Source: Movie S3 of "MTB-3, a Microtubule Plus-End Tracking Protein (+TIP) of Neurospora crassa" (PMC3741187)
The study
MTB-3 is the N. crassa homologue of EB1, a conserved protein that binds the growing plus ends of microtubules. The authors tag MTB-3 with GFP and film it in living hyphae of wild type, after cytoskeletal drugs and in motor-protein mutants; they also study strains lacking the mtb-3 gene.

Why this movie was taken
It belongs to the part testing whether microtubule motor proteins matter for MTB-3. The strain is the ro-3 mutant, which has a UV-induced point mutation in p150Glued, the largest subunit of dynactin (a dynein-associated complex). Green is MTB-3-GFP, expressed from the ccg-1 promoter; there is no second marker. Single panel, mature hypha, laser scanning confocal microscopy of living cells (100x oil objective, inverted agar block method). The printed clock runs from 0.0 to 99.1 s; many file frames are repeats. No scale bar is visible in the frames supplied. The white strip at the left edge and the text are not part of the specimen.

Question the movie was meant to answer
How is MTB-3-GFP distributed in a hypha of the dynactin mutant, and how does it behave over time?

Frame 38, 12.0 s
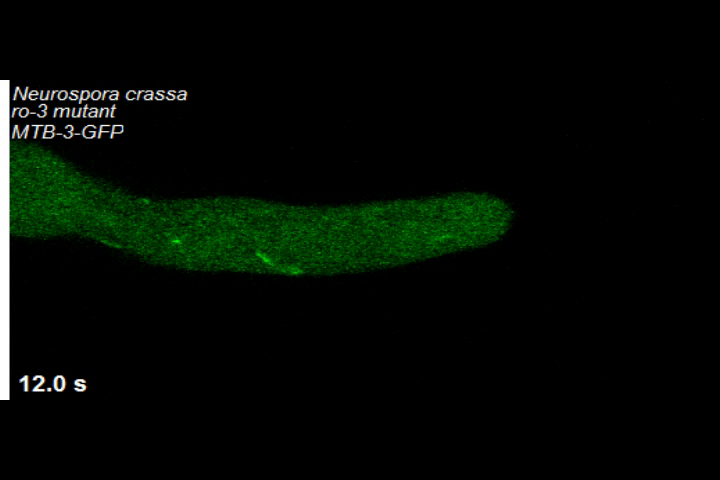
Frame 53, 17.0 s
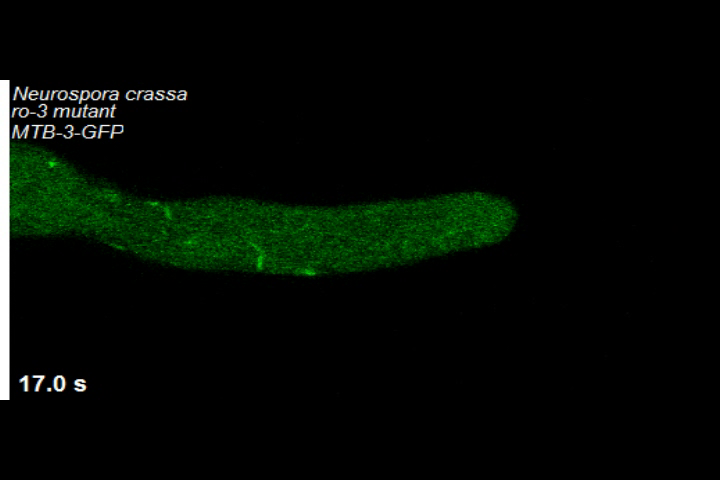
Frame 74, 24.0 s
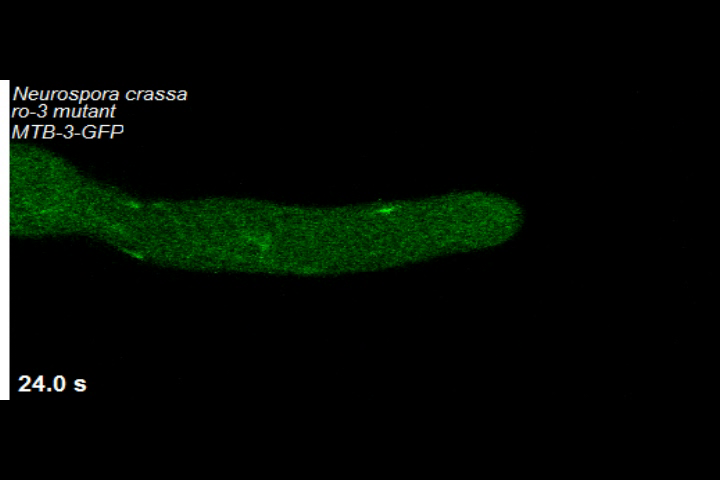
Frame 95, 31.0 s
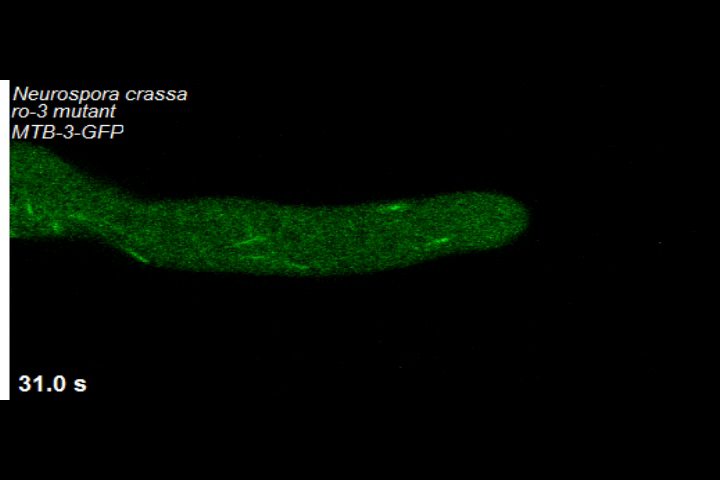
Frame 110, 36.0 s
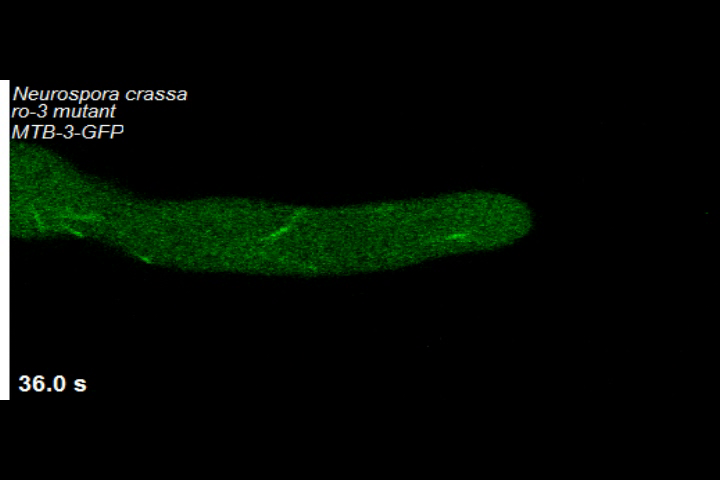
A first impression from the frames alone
Near-apex MTB-3 structures switch flank as the tip veers toward the flank they left. Seen: up to about 50 s, the structures nearest the dome appear in one lane on one side of the axis (about 12-17, 26-38 and 45-49 s). After about 50 s that lane stays empty, and near-apex structures, including the fast streak at 89-99 s, lie on the other side. The apex meanwhile veers toward the emptied side, most clearly after about 80 s. The notes report the turn and the streaks separately, not this change of side. Inference: uneven microtubule supply could steer the tip, but growth here goes away from the labelled flank, the opposite of simple delivery by labelled ends. The turning tip could instead leave straight microtubules off-axis, or a tilted focal plane could hide one flank. One hypha and one turn.

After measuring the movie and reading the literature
Few microtubule ends, tip bend already under way
In one filmed mutant fungal thread, the labelled microtubule ends nearest the tip were on one side in three early episodes and on the other in one late episode, while the tip bent; a quarter to a half of the bend came before the first side emptied, and four episodes cannot show a link.

The test that matters, flank against turning across many hyphae, cannot be run: there is one ro-3 movie with one turn, a single plane and no Spitzenkörper or tubulin marker. Cause is therefore untested.

Neurospora hyphae grow at a tip supplied by microtubules, whose growing ends carry MTB-3. The first reader saw the ends nearest the apex change flank as the tip veered away. Part of this is in the pixels. After collapsing repeats, near-apex detections form four episodes within 100 px of the tip: three of four on the lower flank, ending at 48 s, and one of four above the midline at 89-99 s. The split holds at three thresholds with no inverted-contrast detections.

The word 'switch' claims too much. Nothing is detected within 100 px from 50 to 88 s. Slightly further back, in the stated zone, the upper flank is occupied in all four quarters of the movie. One lane was lost; the population did not cross. The late streak is nearly axial and lies on or below the original straight axis, so only the bent midline makes it upper.

The tip turns by 11-15 degrees, and 25-46% of this precedes the emptying of the lower lane in five of five angle windows. Onset ranges from 8 to 44 s with the window. The reader's impression of the strongest turn after 80 s holds in the two longest windows; the two nearest the tip peak at 35-49 s. Until 98 s the late streak tilts downward like the new axis, compatible with ends following the growth zone.

Some measurements favour the reader. Lanes persist, so sides are not coin tosses. The largest lag correlation, 0.78, has flank asymmetry leading the turn, but surrogates reach it in 15% of cases. Under fair independent sides the observed order has probability 1 in 8.

The other movies do not decide it: wild-type comets occupy both flanks in 15 of 15 frames but that tip barely turns; the tubulin movie is null; S5 is identical to S6; S2 and S4 are too short.

The source paper reports fewer, slower ro-3 comets and no flank analysis in the passages read; Fig. 4D is one still. The nearest paper opened, PMC6613077, shows microtubules near the inside edge of wall-induced bends.

Best reading, inferred: a few persistent tracks sampled during a bend already under way, with help from bend geometry.

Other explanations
1) Geometry: turning tip leaves microtubules off-axis (about 15% as main cause). For: late streak starts on the old axis; upper asymmetry is largest in the last 10 s (0.109). Against: streak tilts with the new axis; early lower offsets do not depend on the reference. 
2) Uneven microtubule supply steers the tip (about 7%). For: asymmetry-led correlation 0.78, not significant. Against: growth goes away from the labelled flank, and turning had begun while that flank was still occupied. 
3) Focal tilt hides one flank (about 8%). For: single plane. Against: cytoplasmic signal per 10 s is 64.5-67 upper and 65-69 lower, edge steepness 12-14 and 11-13. This excludes gross defocus of a flank only; ends out of plane remain possible. 
4) Stage drift or splicing: rear midline moves about 1-2 px, repeats collapsed. Rejected.

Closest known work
PMC6613077 (opened), the nearest: N. crassa hyphae deflected by walls have an off-axis Spitzenkörper, and microtubules gather near the inside edge of the bend and toward the wall at the tip; free hyphae have symmetrical microtubules. Same: flank bias of microtubules around a change of direction. Differs: tubulin, 26 nestling hyphae, wall contact; here EB1 in ro-3, no visible obstacle, 1 hypha. Left as new: only the timing of four plus-end episodes around one spontaneous turn. 
PMC3741187 (opened): same movie, no flank analysis. 
PMC5133687 (opened): sustained displacement of the vesicle supply centre is said to give meandering hyphae; no flank test. 
PMC4371639 (abstract only): contact-induced apical asymmetry in Candida.

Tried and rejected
Per-frame counts as independent evidence: rejected (four episodes). First S6 lag correlation (up to 0.66, turn first): did not survive a changed mask and surrogates, not used. A single onset of 35 s, and my earlier wording that the turn is steady and not strongest after 80 s: withdrawn, as both depend on the angle window. The shortest window even shows a small opposite turn at 0-20 s and a pause at 49-65 s. Drift, splicing and gross one-sided defocus: checked and rejected. S5 as mutant control: unusable.

